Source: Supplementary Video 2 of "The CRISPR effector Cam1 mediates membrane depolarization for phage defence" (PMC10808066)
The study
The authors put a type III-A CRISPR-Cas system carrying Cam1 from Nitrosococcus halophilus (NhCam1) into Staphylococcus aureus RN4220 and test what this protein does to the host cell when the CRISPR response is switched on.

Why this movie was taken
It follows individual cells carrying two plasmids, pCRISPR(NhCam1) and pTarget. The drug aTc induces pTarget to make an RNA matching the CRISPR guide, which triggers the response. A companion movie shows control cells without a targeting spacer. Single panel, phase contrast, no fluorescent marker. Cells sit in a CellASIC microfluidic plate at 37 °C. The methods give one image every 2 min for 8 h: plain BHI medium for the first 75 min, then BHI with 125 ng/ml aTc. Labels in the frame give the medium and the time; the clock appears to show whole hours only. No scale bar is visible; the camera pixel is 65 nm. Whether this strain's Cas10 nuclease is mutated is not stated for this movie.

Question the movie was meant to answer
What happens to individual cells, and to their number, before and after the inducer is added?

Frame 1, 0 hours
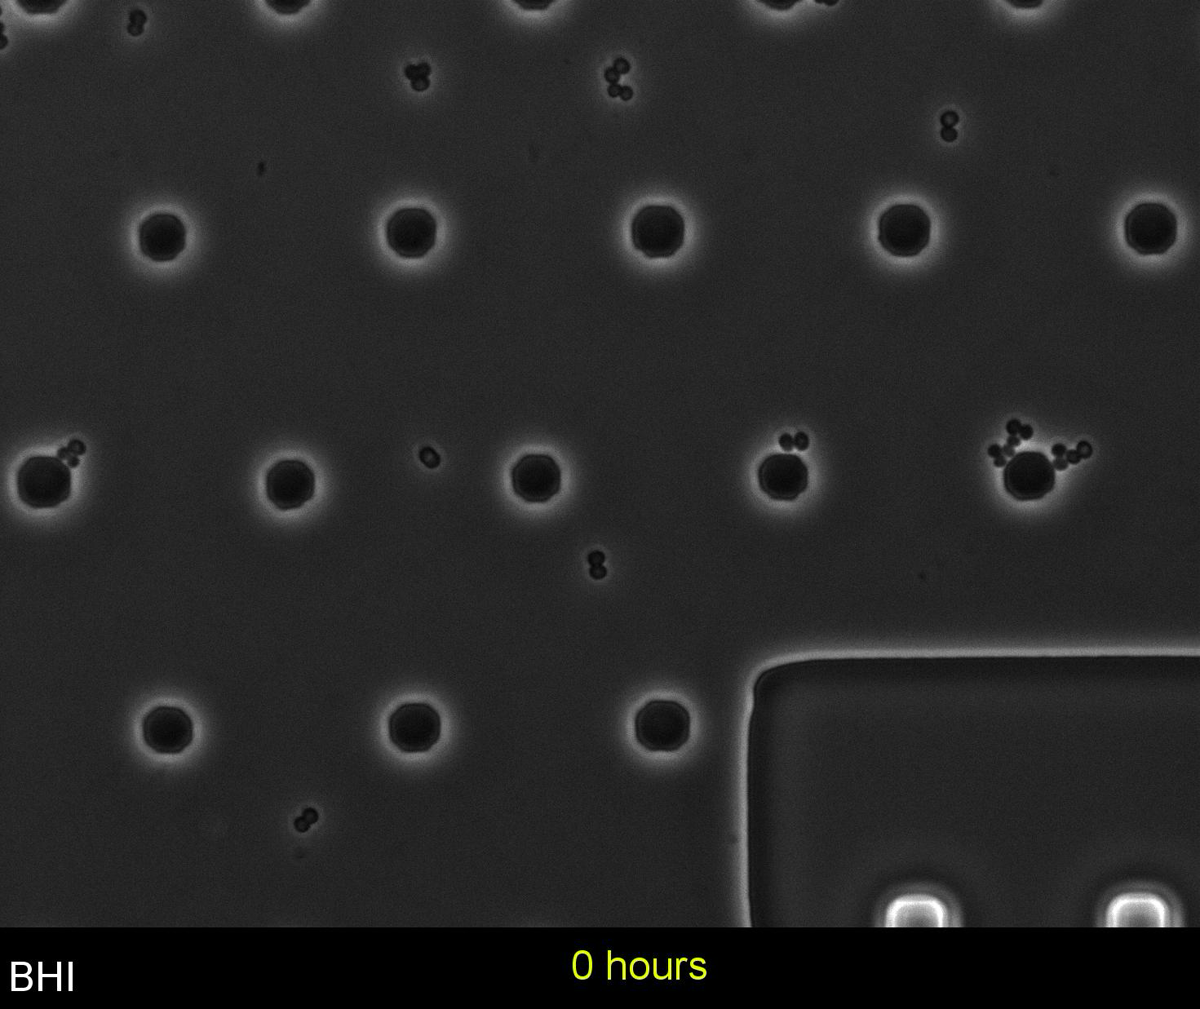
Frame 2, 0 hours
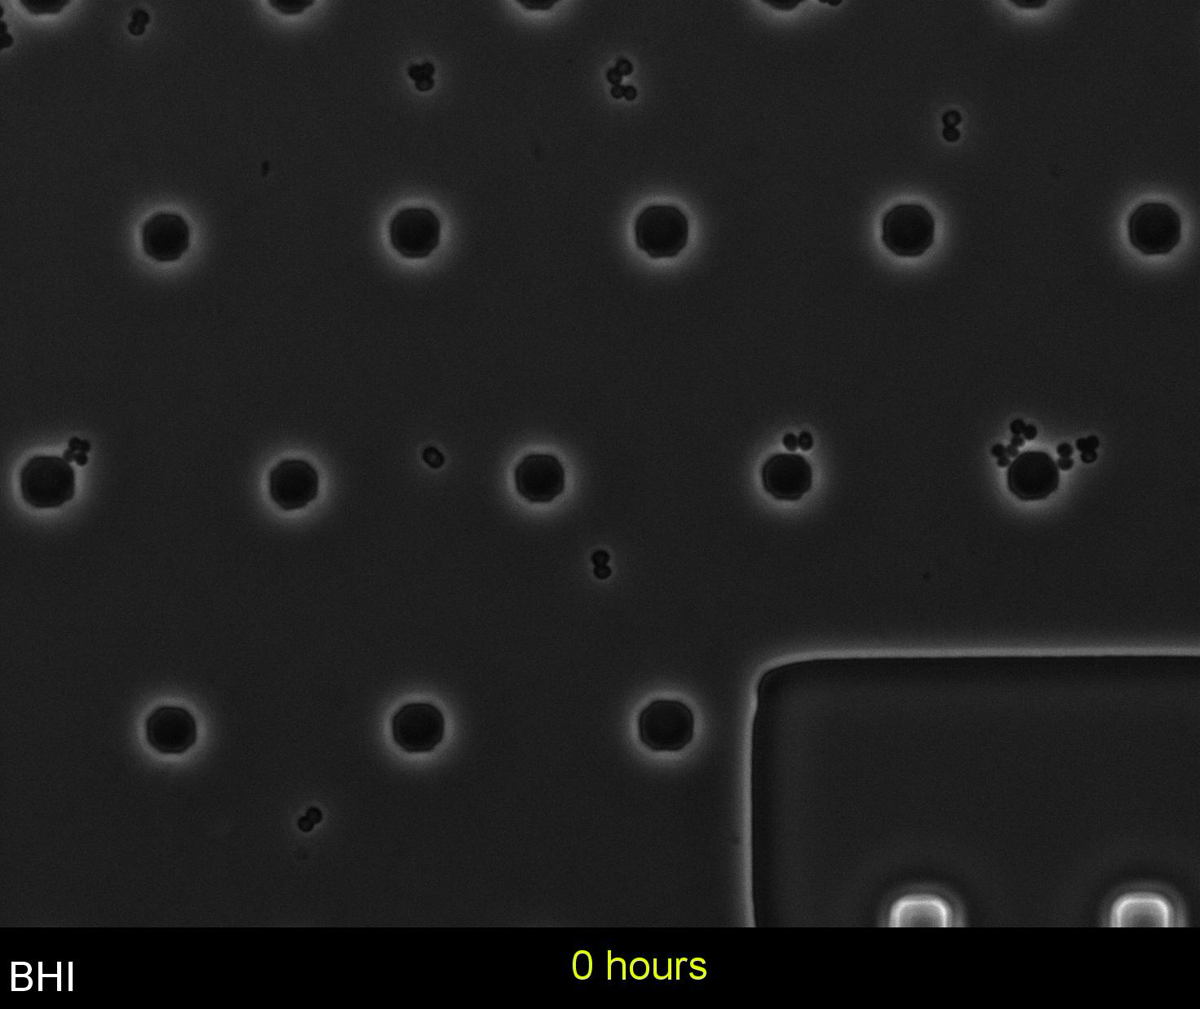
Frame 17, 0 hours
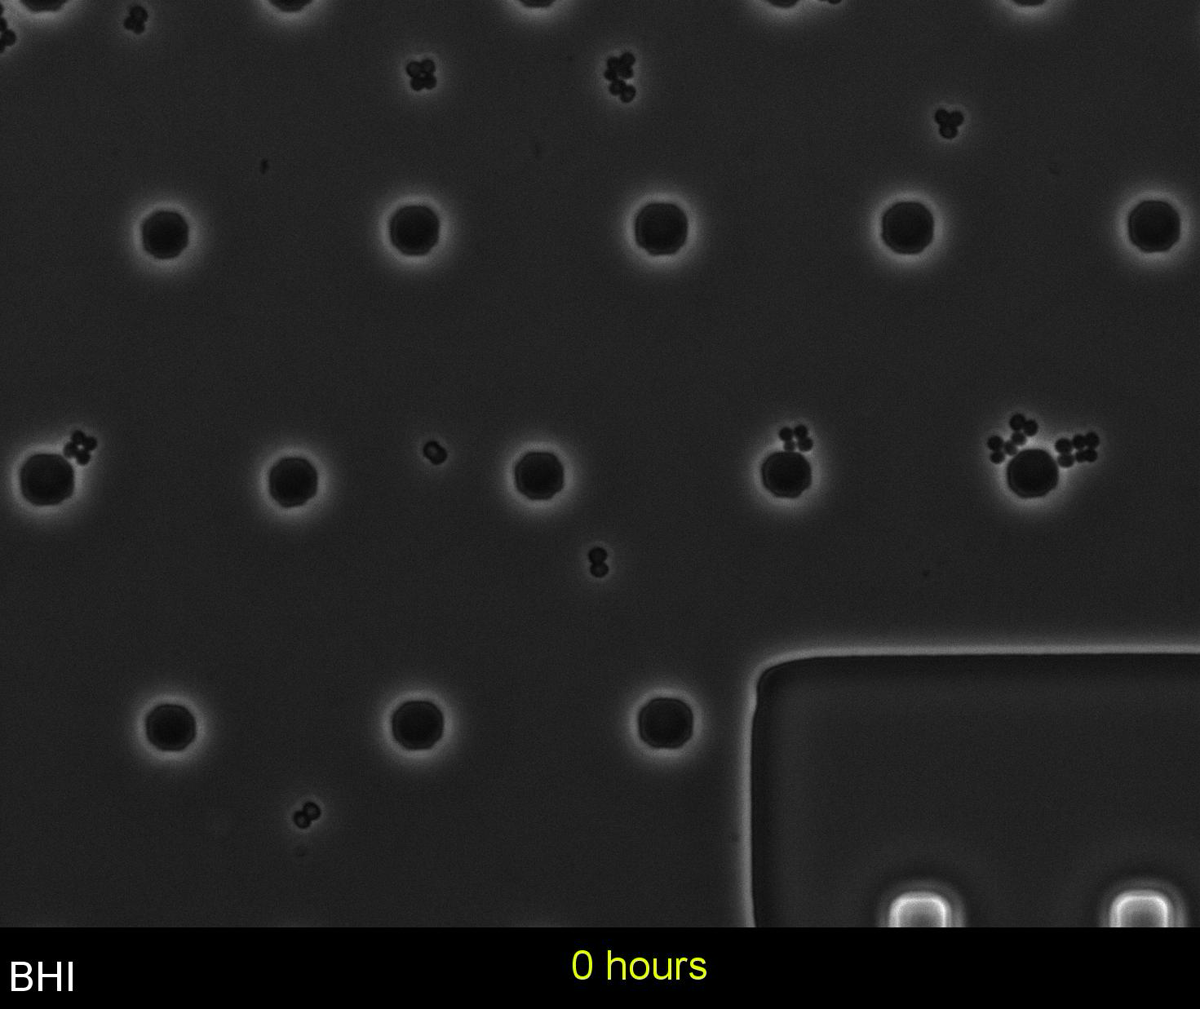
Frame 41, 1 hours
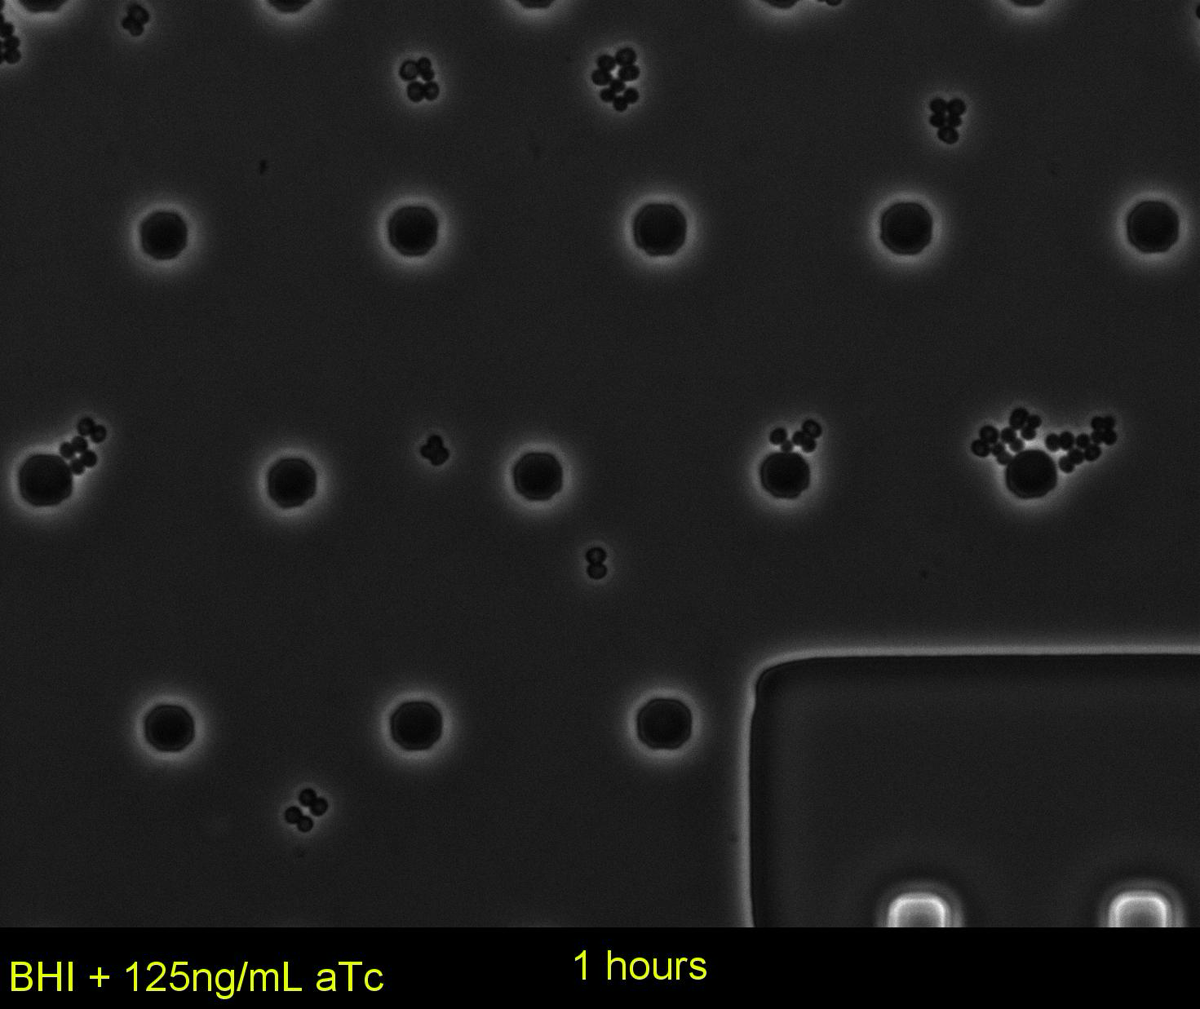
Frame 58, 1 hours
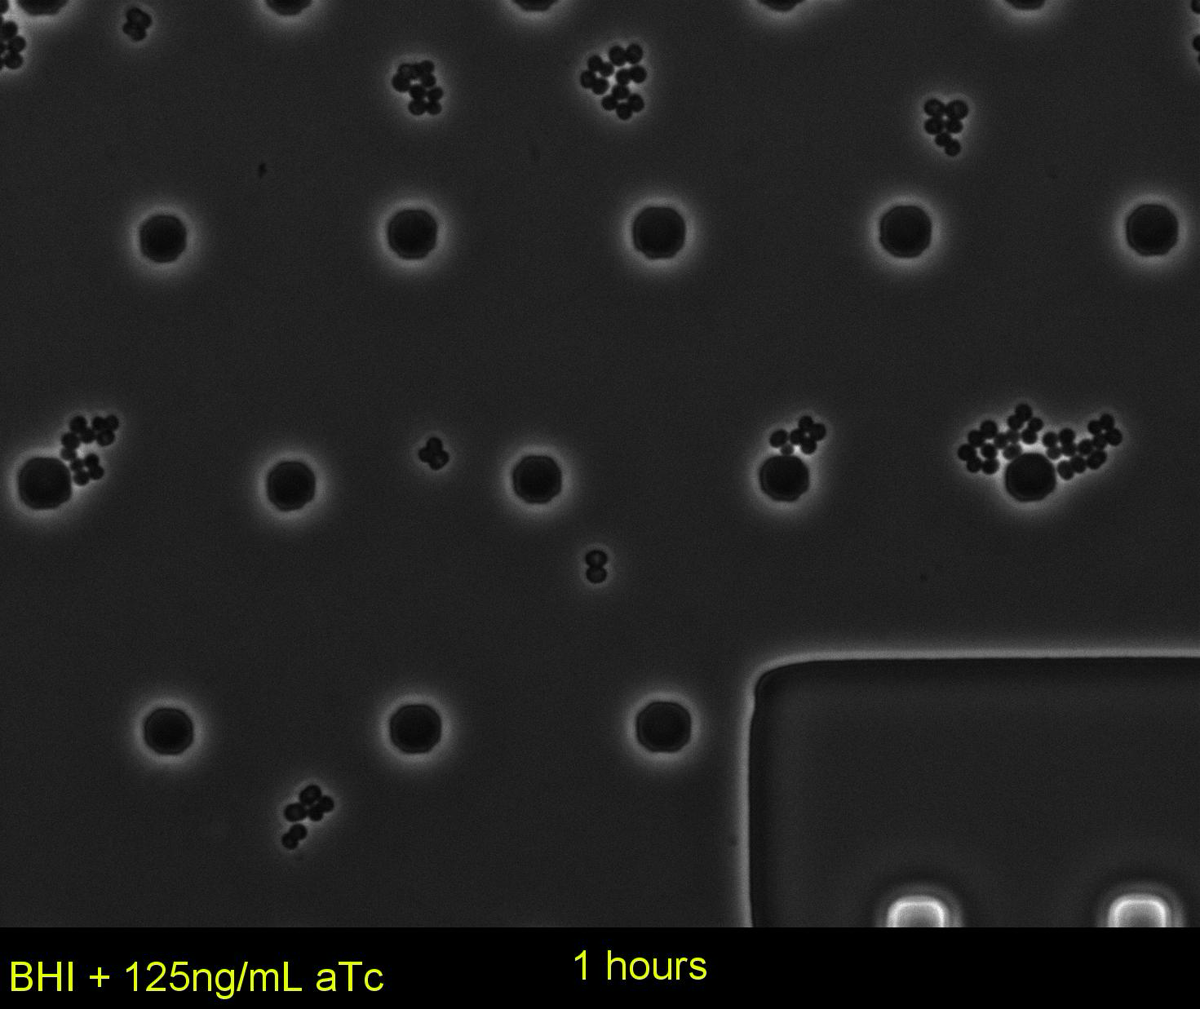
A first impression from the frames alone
Founding pairs in one chamber differ from about seventy-five descendants to three. Seen: the pair below the pillars grows throughout induction, while one small pair reaches three cells and the other stops at a small cluster for hours. All are free of pillars and close together. Inference: the growing family may have lost a working plasmid, escaped by mutation, or stayed below a messenger threshold. Its steady growth with no obvious pause suggests it may never have responded, rather than recovered. The control movie also had a few founders that did not multiply, so the slow families are weaker evidence than the fast one.

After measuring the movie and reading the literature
Unequal bacterial families under an immune-triggered growth brake
After the CRISPR response is switched on, one bacterial pair gives about 70 cells while two neighbours end at three or four, but it is the top of a continuous range, one small family had barely grown before the drug, and uninduced-response control cells also form very unequal families.

What cannot be shown comes first: no reporter marks plasmids, target RNA or messenger, and there is no second induced movie, so the cause of the difference is untested. A test I added also went partly against my first reading.

The unequal families are real. The pair below the pillars grows from two to four cells before aTc and to about 70 by the end; the two founders in open medium end at three or four. But the pair is the top of a range: ten families end, by detected cells, at 68, 51, 48, 26, 26, 21, 14, 4, 3 and 3. The lower open-medium pair had barely grown when aTc arrived, so its small size was largely set beforehand; the upper founder grew first and then stopped, and is the better example of arrest.

Did the big family respond at all? It never pauses, as the first reader saw. Its footprint grows inside the control range up to frame 150. By cell count it is below all five controls early, inside their range in the middle window, and below four of five in frames 110-150. It slows later, but control families have merged by then, so that slowing has no control. Three other induced families are near zero growth by frames 110-150, while none of five controls is. At least four of about thirty cells in the big family stay undivided for about three hours, yet a control family also holds one swollen undivided pair.

The control shows that a wide spread alone does not need Cam1: its single families reach 1 to 52 cells by frame 122, with two founders that never multiply.

My best account, about 55%, is an uneven non-genetic response of single cells on top of ordinary founder differences. The paper's own Fig. 4b supports it: after aTc the flow plot has two clusters, one of which overlaps untreated cells. An escaped founder stays possible at about 12%; Fig. 1c, by eye, puts resistant cells near 0.2%. Plasmid loss during the movie is also open, since the medium is plain BHI.

The paper already states slow proliferation, viable non-growing cells and escapers, but I found no family sizes. The nearest other work I opened is heterogeneous recovery from Csm6 arrest in the same host. What is new is a per-founder count in one field of ten families, of small interest.

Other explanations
(a) Founder A was already an escaper or lacked a plasmid, about 12%. For: largest family, no pause, early footprint growth like control. Against: Fig. 1c by eye gives about 2x10^4 aTc-resistant of about 10^7 CFU, so about 2% for any of ten founders (inference); A's count rate is below 4 of 5 controls in frames 110-150 and falls later. Loss before loading is not excluded.
(b) A sublineage of A escaped or lost a plasmid during the movie, about 13%. For: the medium is plain BHI with no antibiotic mentioned. Against: A's rate falls rather than rises late.
(c) pTarget cleared by active Cas10, about 5%. Movie genotype is not stated; both Cas10 versions are listed with the gp43 spacer and NhCam1.
(d) Family sizes reflect only lag or viability of loaded cells, about 10%. For: the lower pair was slow before aTc, and the control has 2 non-multiplying founders. Against: the upper founder and D stop after growing.
(e) Late slowing of A from crowding or imaging, about 5%. Control b reached 48 cells by frame 158, but no control remains separate later, so this is not excluded.

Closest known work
Nearest: PMC10808066 (source, opened): same movie, slow growth, escapers, and a two-cluster depolarization plot. What is left: per-founder family sizes and timing.
PMC11708336 (passages opened): same S. aureus type III-A system with Csm6 and phage; about half of sorted arrested cells regrow, and cells with higher initial GFP were less likely to regrow. Same: unequal single-cell arrest and recovery. Differs: effector, trigger, sorted cells rather than founders under constant induction.
PMC6122811 (passages opened): E. coli microcolonies near a growth threshold hold arrested and fast clusters. Differs: high lactose and simulation, not CRISPR.
PMC5888573 and PMC10561596 (abstract openings only): growth heterogeneity with MazF; single-cell variability of E. coli CRISPR interference.

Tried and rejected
My first draft said A clearly slowed relative to control and that steady growth was refuted; the matched-window test does not support that before frame 150, so it is withdrawn. The draft's late area-rate argument is also dropped: 10 of 10 Cam1 families were at or below 0.45/h in frames 122-182, but so were 5 of 7 growing control families, where colonies were dense, merging or clipped. Linear growth of A holds only when frames after 150 are included. Tracker fates over 50 frames overlapped between A and control, and 14 of 70 end cells in the long run were unlinked. The first segmentation inflated A's area near the frame edge. Two scripts returned no numbers. Pillar masks hide cells in G, H and I. In a check the boxes of control b, d and e, and A from frame 158, touch colony edges at some times; e and g also include a pillar or chamber border.

